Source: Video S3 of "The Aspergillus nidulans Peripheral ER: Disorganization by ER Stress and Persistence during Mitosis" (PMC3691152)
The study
The authors use live epifluorescence microscopy of A. nidulans to study how the secretory endoplasmic reticulum (ER) is organised in hyphae, which grow by extension at the tip, and test how it responds to drugs, to reductive stress and to nuclear division.

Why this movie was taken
It belongs to the part on mitosis. A hyphal tip cell is followed over a period that includes nuclear division; no drug treatment is mentioned. The cells co-express Sec63-GFP, an endogenously tagged membrane protein of the ER translocon that marks the ER, and HhoA-mCherry (histone H1), which marks chromatin and so nuclei. Top panel: Sec63-GFP, inverted greyscale (darker means more signal). Middle: merge, Sec63-GFP green and HhoA-mCherry red. Bottom: HhoA-mCherry, inverted greyscale. The printed clock is min:sec and runs from 00:00 to 35:00 over 61 frames (about 35 s apart if evenly spaced). According to the general methods, time-lapse frames are maximal intensity projections of deconvolved z-stacks. No scale is given for the movie.

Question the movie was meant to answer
What does the peripheral ER look like before, during and after nuclear division in a hyphal tip cell, and does its organisation change or not?

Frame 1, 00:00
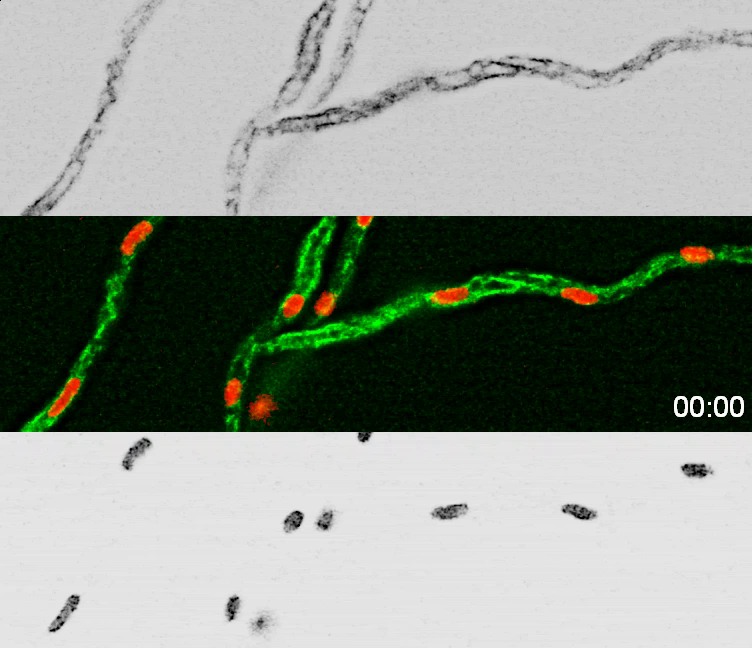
These Aspergillus hyphae are long tubular cells that grow at their tips, and several nuclei share the cytoplasm of each compartment. Their ER is continuous with the nuclear envelope and reaches the cell periphery, where secretory proteins are made for the growing wall and membrane. Sec63-GFP reports the translocon, which feeds new proteins into the ER, and HhoA-mCherry shows the chromatin. In A. nidulans, other work shows that the nuclei of one cell normally divide almost together and that mitosis is semi-open: nuclear pores partly disassemble while the envelope largely persists (PMC4492595). The experiment asks whether the peripheral ER keeps its form while the nuclear part of this same membrane system is remodelled.

The nuclei look interphase now. Their chromatin fills smooth, oval to elongated bodies, mottled but not compacted, spaced along the hyphae and mostly lying with the long axis. The peripheral ER forms strands just under both sides of each hypha, joined by oblique cross-links into an open network in the long hypha, and the nuclei lie in Sec63-poor gaps within it. Because depth is projected, some paired strands could be a cortical layer seen edge-on. Sec63-GFP is nearly twice as strong near the end of the long hypha that meets a crossing hypha as farther back. Growing tips elsewhere in this study carry such a gradient, so this end may be the apex, although one frame cannot show growth.

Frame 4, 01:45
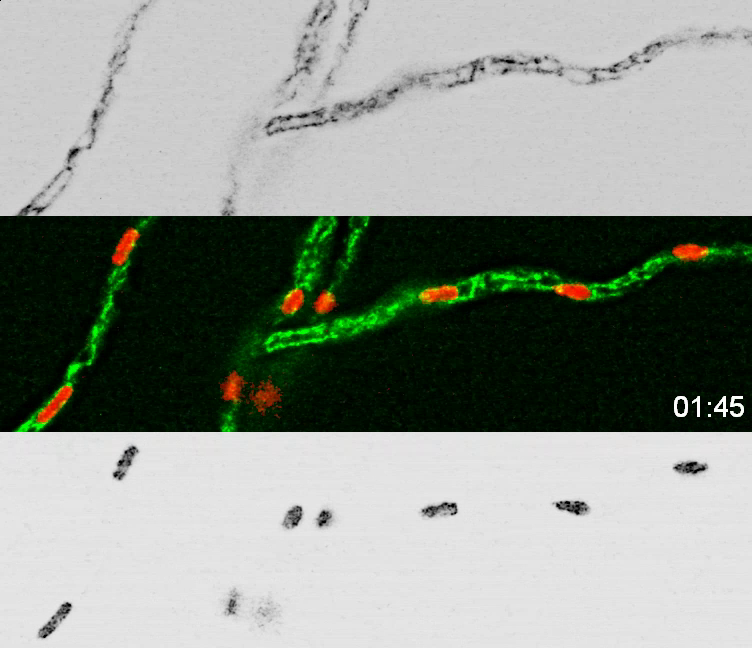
The nuclei stay in interphase, and meanwhile the peripheral ER reworks its fine connections without losing its overall form. In the in-focus nuclei, HhoA-mCherry still fills oval to rod-shaped bodies with mottled, uncondensed chromatin, and none has divided. In the long hypha, the oblique Sec63-GFP links between the first two nuclei give way to a more ladder-like set of cross-bridges, while the strands along both flanks persist. Such change within a minute or two is probably tubules sliding, fusing and breaking, as known from other cells, although 35 s sampling and depth projection hide single events.

At the Sec63-rich end of the long hypha, the flank strands now meet in a clear closed end, as expected where ER lines an apex, though ER bordering a septum could look similar. The hypha's nuclei are displaced slightly toward this end, little more than the hypha itself shifts, so transport is not yet established. The crossing hypha's fading ER and nuclei fit focus loss, not ER breakdown or mitosis.

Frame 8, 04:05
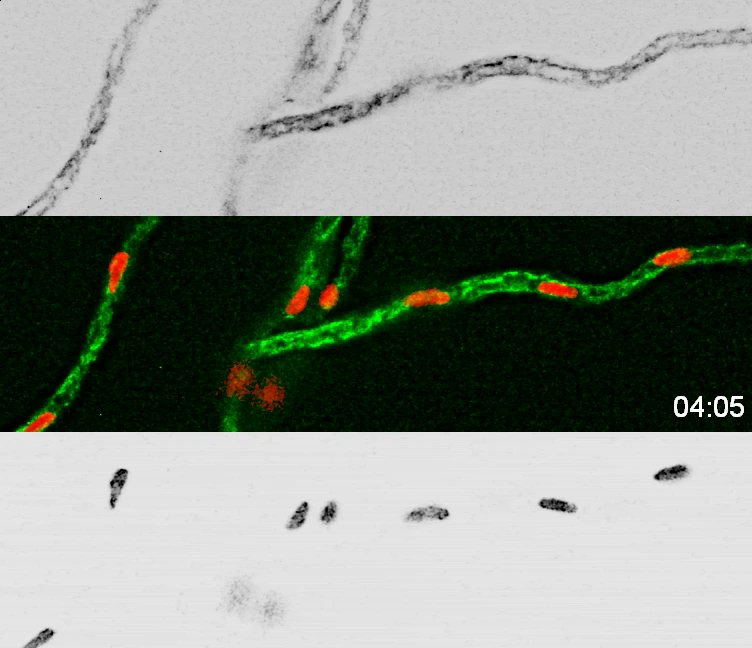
The nuclei are still in interphase but are travelling along their hyphae. HhoA-mCherry fills elongated, mottled bodies, with no compact chromatin and no separating sister masses. Both nuclei of the separate, unbranched hypha slide the same way by roughly half a nuclear length or more, while its outline barely moves. The upper one becomes a teardrop, narrow end leading, as if pulled from the front. In A. nidulans, dynein is needed to spread nuclei along hyphae (PMC6065395), so pulling on microtubules is a likely cause, though cytoplasmic flow could carry them too.

The long hypha's three nuclei move toward its closed end while its bends stay put, which favours real transport. That end of the ER itself advances by about one hyphal width over these two minutes or so, similar to the nuclei, and tapers; this fits an extending apex with nuclei following behind, although a tube rising into focus could add to it.

The peripheral ER keeps its flank strands as nuclei pass and its cross-links are remade; in the unbranched hypha a patchy, partly single strand now reads as a two-sided mesh, perhaps helped by focus.

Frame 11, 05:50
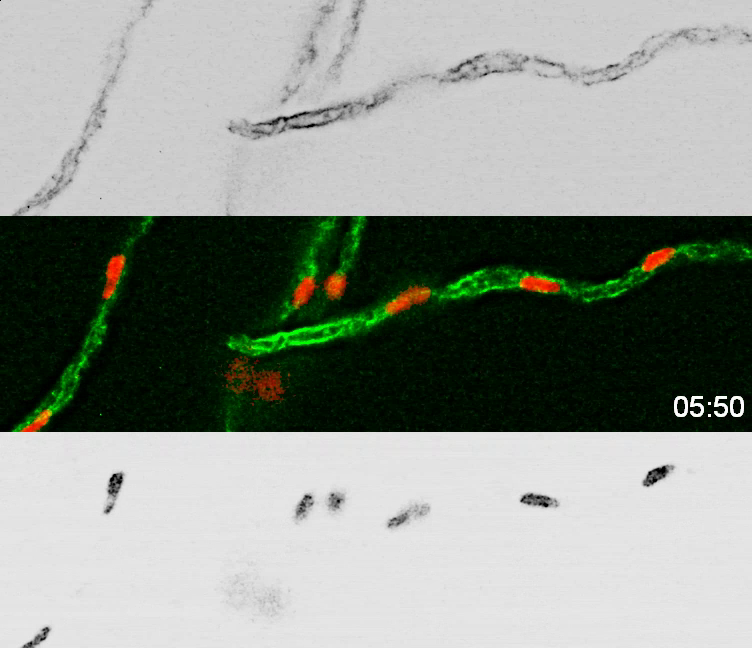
The nuclei remain in interphase, with HhoA-mCherry still mottled through whole elongated bodies and no condensed or paired masses, but their movements now differ between hyphae. In the unbranched hypha the earlier run has nearly stopped, consistent with intermittent pulling on nuclei rather than steady streaming. The long hypha's three nuclei keep moving toward its closed end, and the first tilts to follow the bend in its tube. The bends shift only about a quarter as far as the nuclei, so most of this is transport. The ER end advances by about the same distance as the front two nuclei, which suggests that they follow an extending apex. The two nuclei in the crossing hyphae beside it drift slowly the other way in their own tubes.

The peripheral ER keeps its two-sided form. Behind the advancing end, a knotted mesh of Sec63-GFP resolves into two smoother flank strands with fewer cross-links, while the ER between the first two nuclei stays networked. Cross-links may have been lost or have slid along the flanks, though a focus change could contribute: the first nucleus and the ER beside it dim together. This still serves as the pre-mitotic baseline.

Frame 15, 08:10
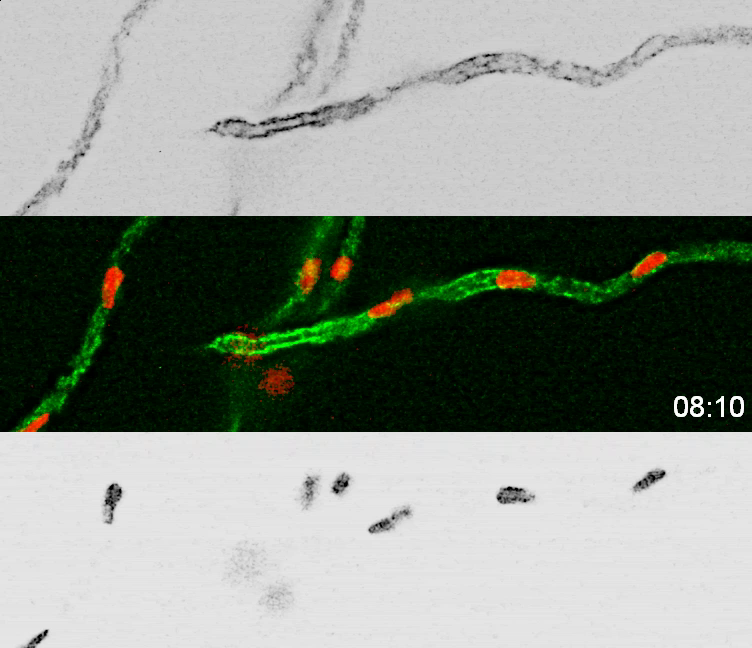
The long hypha is growing at its closed, Sec63-rich end. This end of its peripheral ER advances step by step past the defocused crossing hypha, by more than a hyphal width since 05:50, while the hypha's bends stay nearly in place. Its three nuclei move the same way, the front two by about as much as the end and the third less, so they are keeping station behind an extending apex, probably drawn along microtubules. A tube emerging from below focus could still contribute, because no wall or plasma membrane is marked.

Sec63-GFP is strongest in the flank strands behind this end, about twice the signal farther back, which would put translocation capacity close to where secretion builds new wall. The strands lengthen with the advance, and a mesh forms ahead of the first nucleus. The blurred nucleus now beneath the end belongs, by its defocus, to the crossing hypha.

HhoA-mCherry remains mottled in undivided nuclei, so this is still interphase; the second nucleus merely becomes blunter.

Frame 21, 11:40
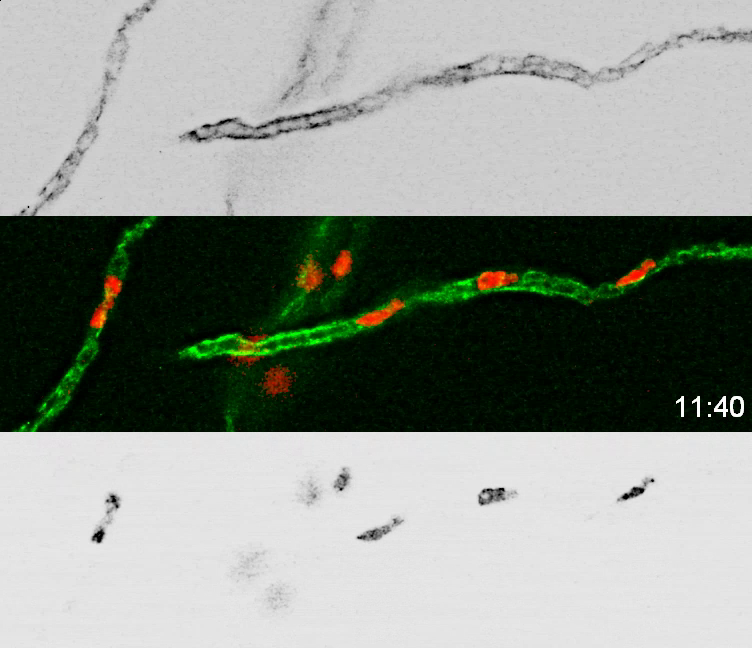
The unbranched hypha's upper nucleus has entered mitosis and is now probably in anaphase. Its mottled HhoA-mCherry gathers into coarse clumps by about 09:20 and compacts over the next minute or so. It then separates abruptly, between 11:05 and 11:40, into two dense masses along the hypha, still linked by faint chromatin. Spindle elongation probably drives this, with lagging chromatin forming the link. Its former neighbour has left the view, so synchrony within this hypha cannot be tested.

Around the dividing chromatin, Sec63-GFP still marks flank strands and cross-links, with an open mesh beyond both masses. The peripheral ER therefore neither collapses onto the nucleus nor visibly fragments, though the nuclear envelope is not resolved.

The long hypha's tip keeps advancing, supporting apical growth, while its three nuclei follow undivided. The rear two now trail tapered tails, probably from forward pulling, though early condensation is possible. This difference fits independent mitotic timing in separate hyphae.

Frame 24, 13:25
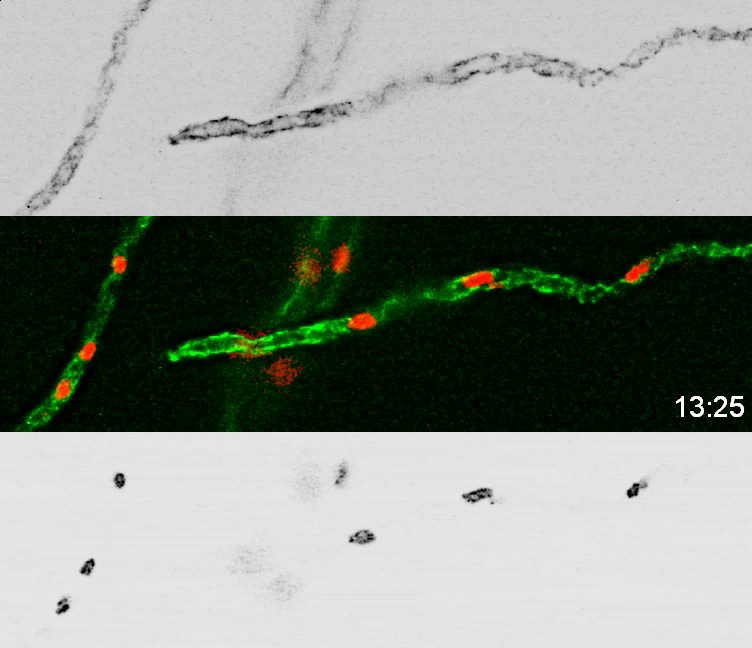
The unbranched hypha's nucleus completes chromatin segregation and probably passes through telophase toward mitotic exit. By 12:15 the faint link has gone and the sister masses lie more than twice as far apart. They spread further by 12:50, then the upper one recoils toward its sister as both become small ovals with mottled HhoA-mCherry, suggesting early decondensation. Spindle elongation followed by disassembly would explain spreading then recoil. A third compact nucleus enters from below and closes on the lower sister. It is probably a daughter of the neighbour that left view, supporting near-synchronous mitosis in this hypha, which I had called untestable.

Sec63-GFP keeps its two-sided mesh beside the daughters; the ER between the sisters thins and dims, but the same stretch was about as dim before division, so focus or ordinary remodelling may explain it. It reads as a mesh again by 13:25.

In the long hypha all three nuclei shorten and lose about a quarter of their chromatin area between 11:40 and 12:15, then become coarsely clumped. This near-simultaneous change makes early condensation more plausible than pulling alone, but none has divided. The tip meanwhile advances at about its earlier pace.

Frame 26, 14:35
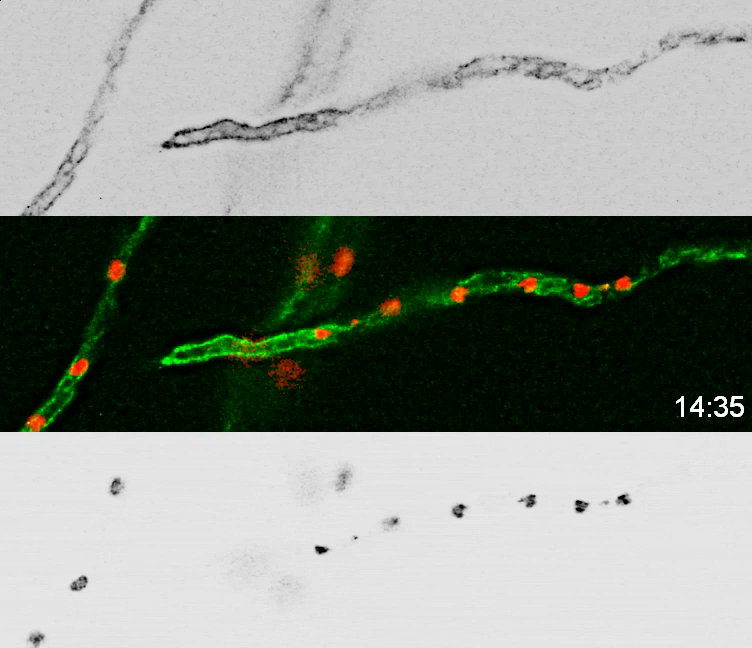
All three nuclei of the long hypha now go through anaphase, which confirms that their earlier clumping was mitotic condensation. At 14:00 the front two are dumbbells of HhoA-mCherry joined by thin chromatin bridges, already about equally separated, while the third is only elongated. By 14:35 all three have become sister pairs, with the rear pair least separated, about as far apart as the front pairs were one frame earlier. The rear nucleus thus lags by only about 35 s, which fits a mitotic signal shared through the cytoplasm; one late nucleus does not establish a wave from the tip. This hypha divides two to three minutes after its neighbour. The small chromatin bodies left between the sisters of the first and third pairs may be late-segregating rDNA, since the A. nidulans nucleolus is known to be left between the forming daughters (PMC4492595).

Sec63-GFP keeps clear flank strands behind the apex, which advances at its pre-mitotic pace, and a mesh around the middle sisters. Cytoplasmic microtubules are thought to disassemble as A. nidulans enters mitosis (PMC3967960), so this cortical ER may not depend on them over this time, though microtubules are not imaged here.

In the unbranched hypha the lower daughters move apart again, with the lowest nearing the edge of view.

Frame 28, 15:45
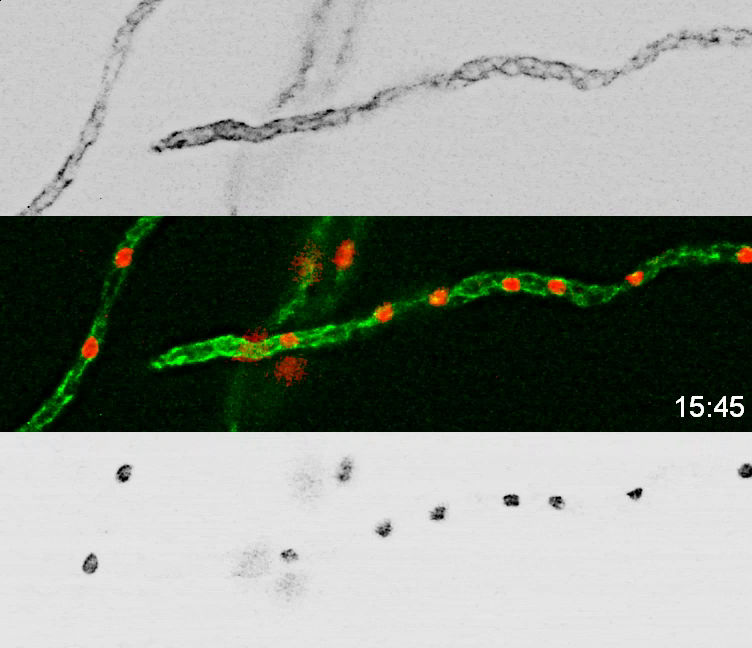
The long hypha's nuclei complete segregation and enter late anaphase or telophase. The third sister pair nearly doubles its separation by 15:10, then almost stops, while the front pair spreads further and also levels off. This fast, then stalled movement fits spindle elongation reaching its limit. The front daughter of the third pair now lies closer to the second pair's rear daughter than to its own sister, so spacing no longer reveals lineage. The small chromatin bodies have gone by 15:10, as expected if late rDNA joined the daughters, though fading or defocus remains possible. A compact nucleus also appears at the rear edge, possibly a daughter from a further division.

The peripheral ER stays networked as daughters pass through it. Sec63-GFP forms a crossed mesh around the middle sisters, no brighter beside the chromatin than elsewhere, and a mesh fills the space between the tip's flank strands, perhaps because focus moved to the upper or lower cortex. The apex still advances by about half a hyphal width in this interval, as fast as before mitosis, so nuclear division does not visibly slow extension.

In the unbranched hypha, two daughters travel the same way, the lower now teardrop-shaped, suggesting that interphase-like pulling has resumed.

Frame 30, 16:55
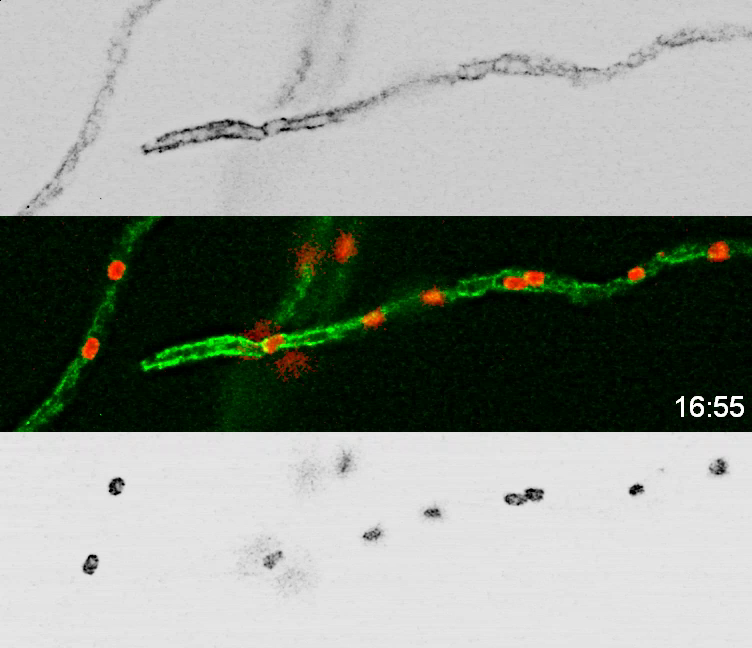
The nuclei leave mitosis and become mobile again. The second pair's rear daughter and the third pair's front daughter, which are not sisters, meet within about 35 s. They lie side by side at 16:20 and are resolved as two touching nuclei at 16:55, so they have not fused. They may have slid past each other, but rebound is equally possible. Spindles do not link nuclei from different pairs, so renewed cytoplasmic microtubules and dynein probably move them. The front daughter follows the apex while the third pair's rear daughter barely moves, which argues against uniform streaming. The daughters' chromatin spreads over a larger area, and HhoA-mCherry surrounds paler centres in several nuclei, consistent with decondensation and perhaps nucleolar reassembly.

The tip keeps advancing, with Sec63-GFP in two sharp flank strands up to the end, and the network persists around the meeting nuclei. The earlier mesh between the tip strands is now less evident, probably because focus lies nearer mid-depth.

In the unbranched hypha, the lower teardrop-shaped daughter rounds and stops, weakening my suggestion of sustained pulling.

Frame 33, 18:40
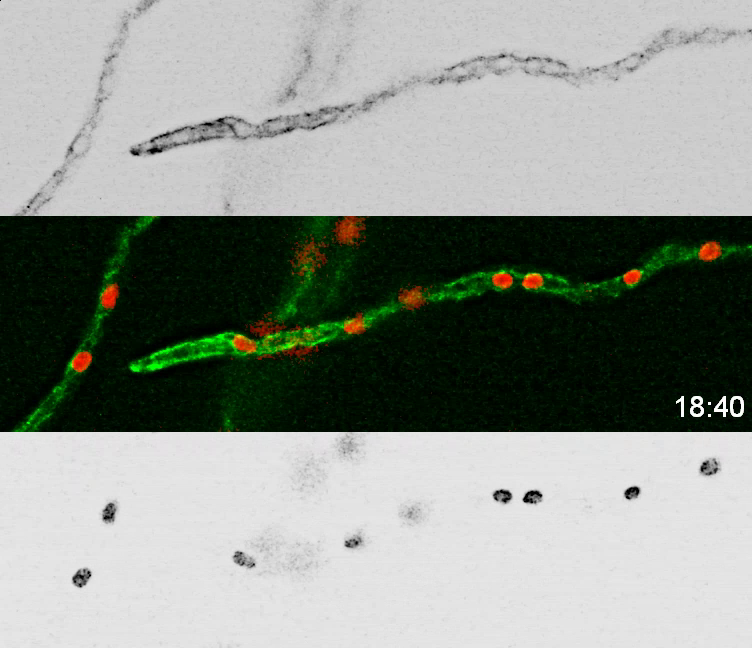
The daughter nuclei settle into interphase and redistribute behind the growing tip. The two non-sisters that met have separated by 17:30: the front one moves toward the apex while the rear barely shifts, so contact ended without fusion, though passing and rebound still cannot be told apart. The front daughter advances more than twice as far as the apex and gains on it, briefly lengthening as it passes the bend. The next two also move forward, but less. As the hypha's bends stay nearly in place, unequal pulling by microtubules and dynein fits better than uniform flow. In the unbranched hypha, the lower daughter moves again, so its stop was only a pause, and the upper one gains on it.

HhoA-mCherry is mottled in compact ovals, as expected after mitotic exit. Sec63-GFP keeps its flank strands and cross-links, locally rearranging around the front nucleus as it passes. Thus the peripheral ER retains its interphase form after division, while probably supplying continued tip growth.

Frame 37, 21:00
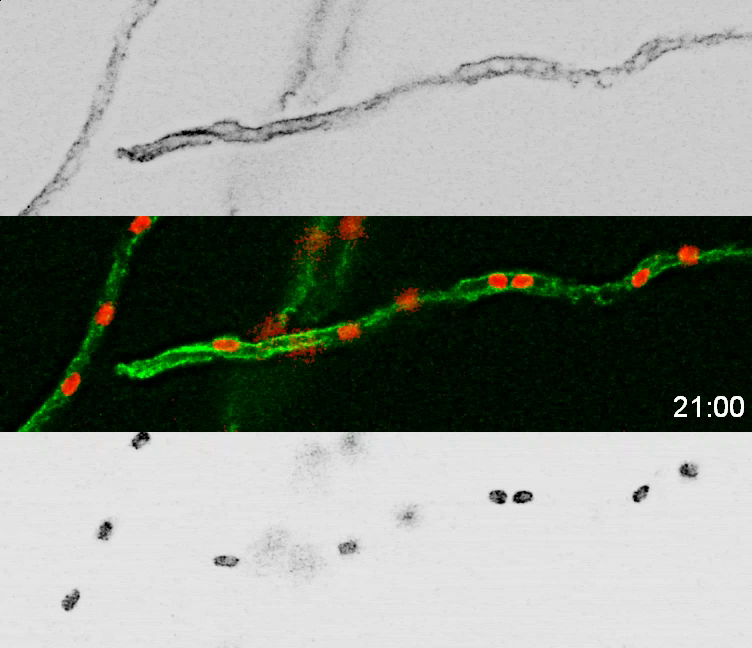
The daughter nuclei are in interphase and moving independently along the long hypha. The third pair's rear daughter steps away from the tip between 19:50 and 20:25, tilting with the bend in its tube, while the nucleus behind it had already made an elongated forward jump by 19:15 and then slowed. Such opposite, intermittent steps argue further against uniform streaming and suit motors pulling on microtubules of either direction. The front daughter stretches along the hypha and is briefly tapered at its leading end as it follows the apex, slightly outpacing it. The two non-sisters draw closer again by 19:15, move apart briefly at 20:25 and close up once more, without fusing. In the unbranched hypha, three nuclei move the same way, one newly entering view; the upper two have stopped by 21:00 while the lowest still moves on, so shared flow there is possible but would have to be uneven.

The apex advances a little more slowly than during mitosis, and Sec63-GFP now shows two clean flank strands behind an irregular, hooked end. The mesh between them fades, probably partly through focus. The ER therefore keeps its peripheral form several minutes after mitosis, with only local remodelling.

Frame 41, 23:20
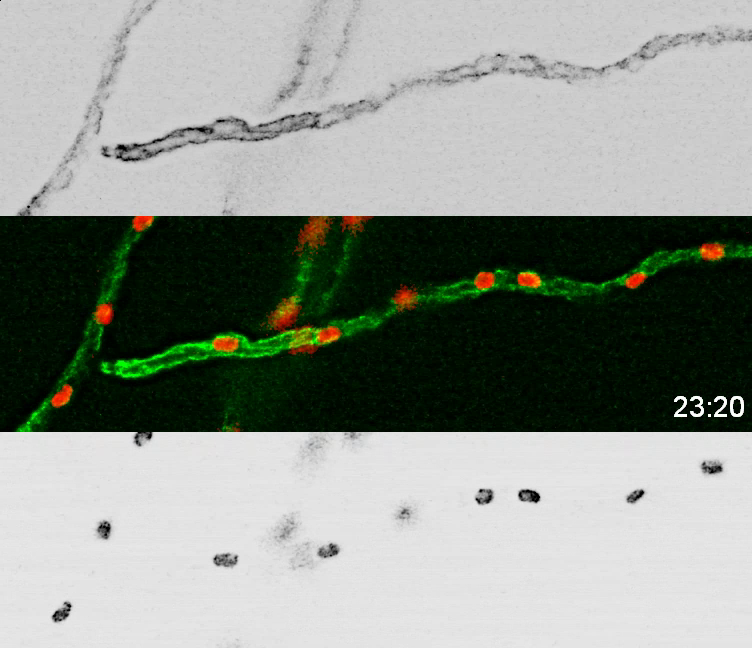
The daughter nuclei stay in interphase and spread out independently while the apex extends. The two non-sisters separate as one moves toward the tip and the other away; by 22:10 the latter tapers at its leading end, as if pulled there. The rearmost nucleus pauses, then moves away from the tip after 22:10. The second nucleus moves forward, but the front daughter stops, so the apex draws ahead and its earlier pursuit was only temporary. Opposite movements in one cytoplasm again suit motor pulling along microtubules, probably helping space the nuclei. In the unbranched hypha the lowest nucleus moves on while the middle one stays, further weakening a shared flow there.

Sec63-GFP keeps paired flank strands up to the apex, whose irregular end is now less hooked. Ahead of the second-rearmost nucleus, the looped ER smooths into more continuous strands, perhaps through tubule fusion or sliding, or partly focus. Such remodelling long after division, as before it, looks like ordinary interphase turnover rather than recovery from mitosis.

